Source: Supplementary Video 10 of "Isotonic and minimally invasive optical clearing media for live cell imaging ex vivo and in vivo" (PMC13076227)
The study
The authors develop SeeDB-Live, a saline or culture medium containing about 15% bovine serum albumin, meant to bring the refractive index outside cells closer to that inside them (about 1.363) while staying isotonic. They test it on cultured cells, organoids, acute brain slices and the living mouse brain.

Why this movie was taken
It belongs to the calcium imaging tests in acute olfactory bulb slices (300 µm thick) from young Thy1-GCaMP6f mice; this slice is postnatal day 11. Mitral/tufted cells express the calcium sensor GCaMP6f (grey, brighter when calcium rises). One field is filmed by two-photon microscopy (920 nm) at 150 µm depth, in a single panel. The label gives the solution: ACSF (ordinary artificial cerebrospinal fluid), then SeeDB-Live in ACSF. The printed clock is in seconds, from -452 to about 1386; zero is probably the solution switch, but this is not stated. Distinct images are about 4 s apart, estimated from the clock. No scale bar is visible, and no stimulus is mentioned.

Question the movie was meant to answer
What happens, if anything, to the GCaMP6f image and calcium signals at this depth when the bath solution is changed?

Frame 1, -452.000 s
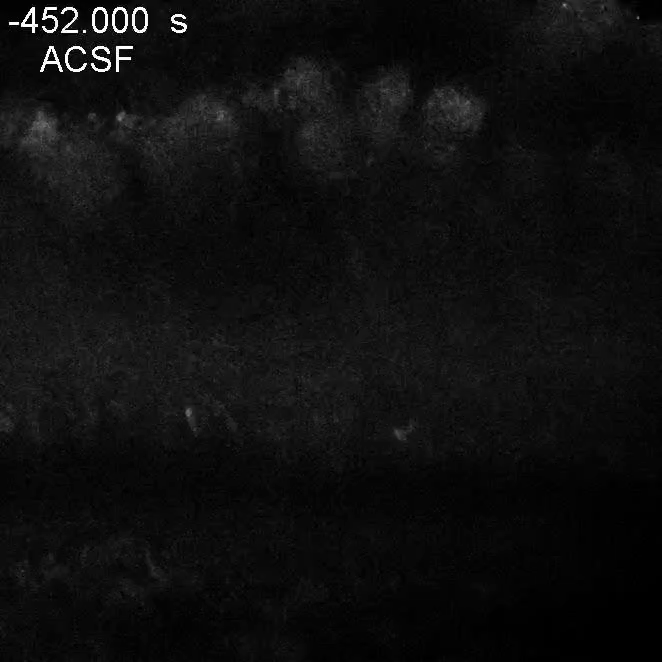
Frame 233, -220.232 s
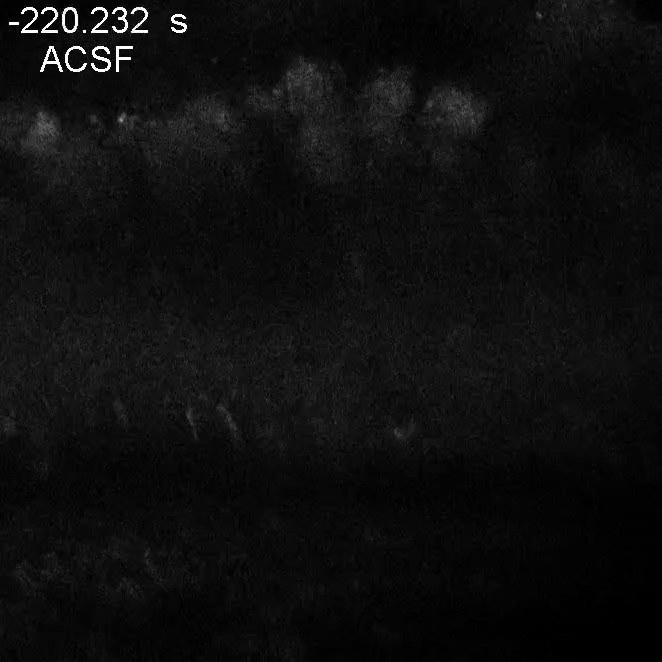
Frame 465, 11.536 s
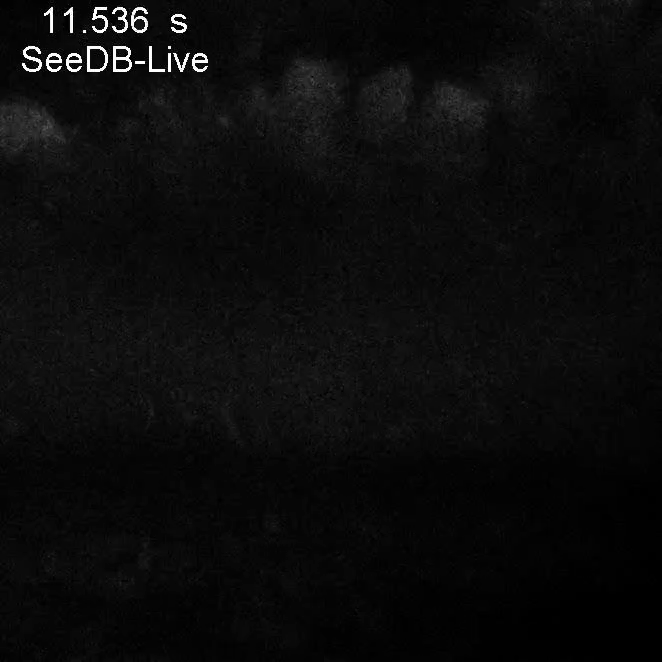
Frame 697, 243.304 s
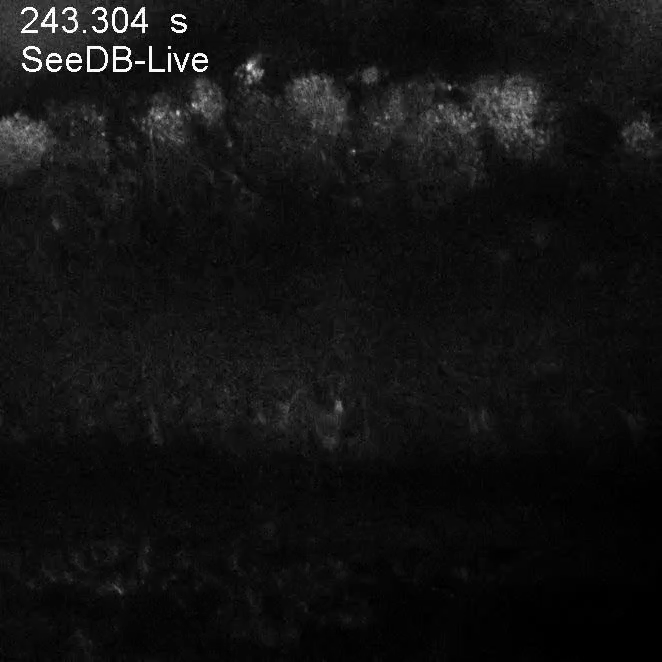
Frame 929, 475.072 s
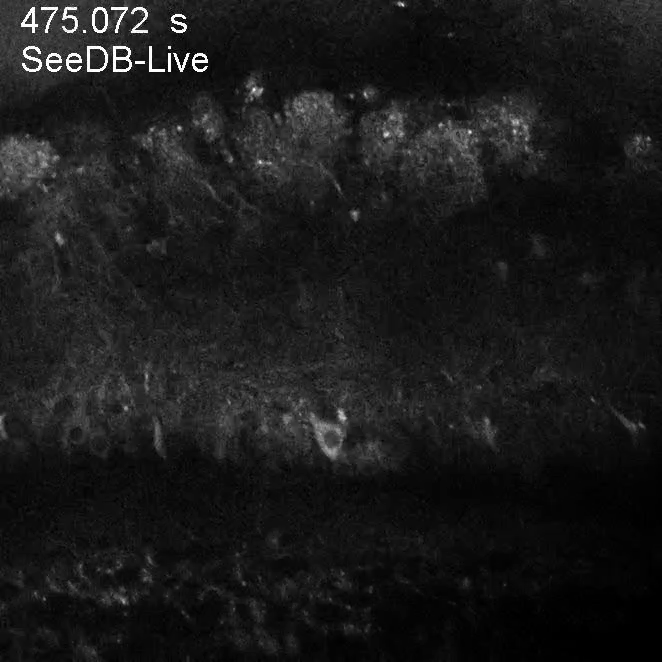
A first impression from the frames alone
Shared bursts seem to begin about 11 minutes after SeeDB-Live, later than optics alone easily explains. Seen: in ACSF only left-hand glomeruli flash and the deeper layers hold a steady haze. From about 335 s single mitral cells and their dendrites are clearly resolved, yet activity is mostly local, with only small or faint shared events (475, 535 s). From about 687 s, bursts light several glomeruli, many mitral somata and plexiform neuropil (743, 855, 931, 1050, 1142, 1190, 1266, 1294-1306 s), and the largest and longest comes last. Inference: scattering lowers signal and detail, but a burst that brightens a whole layer should still appear in ACSF as a fractional flash of the haze. Onset minutes after somata became visible also suggests a real rise in network excitability, for example from calcium binding by albumin, slow potassium or pH changes, or simple time in the bath. Plane drift and continuing clearing still compete.

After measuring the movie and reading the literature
Shared bursts grow gradually as the slice clears
In one young mouse olfactory bulb slice, many cells flash together from about 6 minutes after the clearing fluid arrives and the flashes near the glomeruli later get bigger, but the view drifts to different cells throughout and similar shared flashes occur in ordinary fluid in another movie, so a change in excitability is not shown.

The tests that would settle this finding, an ACSF-only slice, washout and a z-tracked plane at 150 um, do not exist in the files. What follows concerns one slice.

Mitral and tufted cells of the young bulb fire spontaneously. Here they do so together 24 times: several glomeruli, the tufted cells below and many mitral somata brighten in one image, far above a per-tile shuffle (14 frames against 0.1). None of the 24 is in ACSF. The stated onset fails: 5 events occur between 367 and 666 s, and the rate step to 19 in the next 703 s is not significant (p=0.14). Size grows only near the glomeruli: the superficial peak rises from a median 0.13 to 0.34 (p=0.012, uncorrected, 5 against 19 events), while the mitral layer shows no clear change. After 683 s nothing trends further, so the last burst being largest and longest is a single case.

Could clearing do it alone? For deep layers before the switch, yes: fine contrast is 7 to 10 times lower in ACSF, and late bursts cut to a tenth nearly vanish (3-4 of 97 frames). For the superficial layer it is not enough. Glomerular contrast is nearly flat after 500 s, yet halved late bursts should give 24 of 97 strong frames where 6 of 46 are seen, and 25 of 97 where ACSF gives 2 of 102. In the mitral layer at 500-683 s the same prediction (17 of 97) also exceeds what is seen (2 of 46).

That argument assumes the same cells, and the plane does not hold still. Likeness to the final view climbs steadily from 0.41 through 0.70 at 750 s to 0.95 at 1150 s, glomeruli enter and leave, and layer spacing shrinks by a tenth. Drift, clearing and bath time are therefore confounded.

Other movies show that shared mitral flashes need no albumin. In Video 9 they fill 8 of 180 frames in first ACSF, 46 in SeeDB-Live and 39 after washout. The low first count allows an effect of medium; the high washout count favours time or plane. Video 9 lacks the superficial bursts seen here.

The paper uses the movie for brightness and dF/F; Fig. 3l-n and reviewer Fig. R7 plot medians, maxima and soma values to 15 min, not bursts. Bulb-generated synchronous activity is known. What is left is a time course in one slice.

Verdict: real bursts, gradual rather than beginning at 11 minutes, with superficial growth whose cause cannot be told.

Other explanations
(a) Pure optics, same cells, constant activity: 10%. For: deep-layer ACSF silence fits. Against: superficial predictions above. (b) Medium-specific excitability rise: 15%. For: mitral dF/F in the paper's titration is very sensitive to total Ca/Mg; 8 vs 46 frames in Video 9. Against: paper finds no change in amplitude or frequency in 18 cells from 3 mice at 100 um; 39/180 frames in washout ACSF; no trend after 683 s. Mechanism (calcium, potassium, pH) untested. (c) Spreading depression or damage: 4%. The paper saw it once at 174 mM sodium; here bursts last one to four images and the signal returns to baseline. (d) Flicker or splice: 1%. Granule layer rises only 0.06-0.07 while a superficial box exceeds 1, and single dendrites and somata light.

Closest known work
PMC13076227 (opened): same movie; brighter image and larger dF/F, not shared-burst timing. PMC11873734 (opened, passages; review by the senior author): bulb-generated spontaneous activity via dendro-dendritic glutamate, waves at P1-2, glomerulus-specific patchwork from P3, also ex vivo; partial GABA-A block resynchronises P6 tissue (unpublished data cited there). Same: spontaneous shared mitral/tufted activity. Left as new: only the time course of multi-glomerular bursts in one P9-11 slice during medium exchange. Seen as abstract openings only: PMC7244196 (accessory bulb ensembles), PMC4254087 (asynchronous mitral bursts in rat).

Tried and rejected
Sharp onset near 687 s: not supported. Growth continuing after 683 s: none. Fixed boxes: layers move. Whole-field registration: layers move by different amounts. Column correlation as synchrony index: ACSF mitral and deep plexiform values (0.51, 0.64) are as high as late ones (0.42, 0.52), from slow common changes or otherwise; this also counts against a synchrony rise. Printed label (rows 7-71) overlapped the early glomerular band; repeated without it, late-vs-early remained (p=0.032). Glomerular fine-contrast in a check is contaminated by that label and not used. First degradation run gave no output; the rerun uses tile averages, flat background and noise that includes activity, so it is approximate. Video 9 at 4.4 s bins: 0/44, 4/44, 4/44; its panels differ in plane and sharpness, and its superficial and plexiform bands show almost no shared frames (0-1 of 180), unlike the main movie.

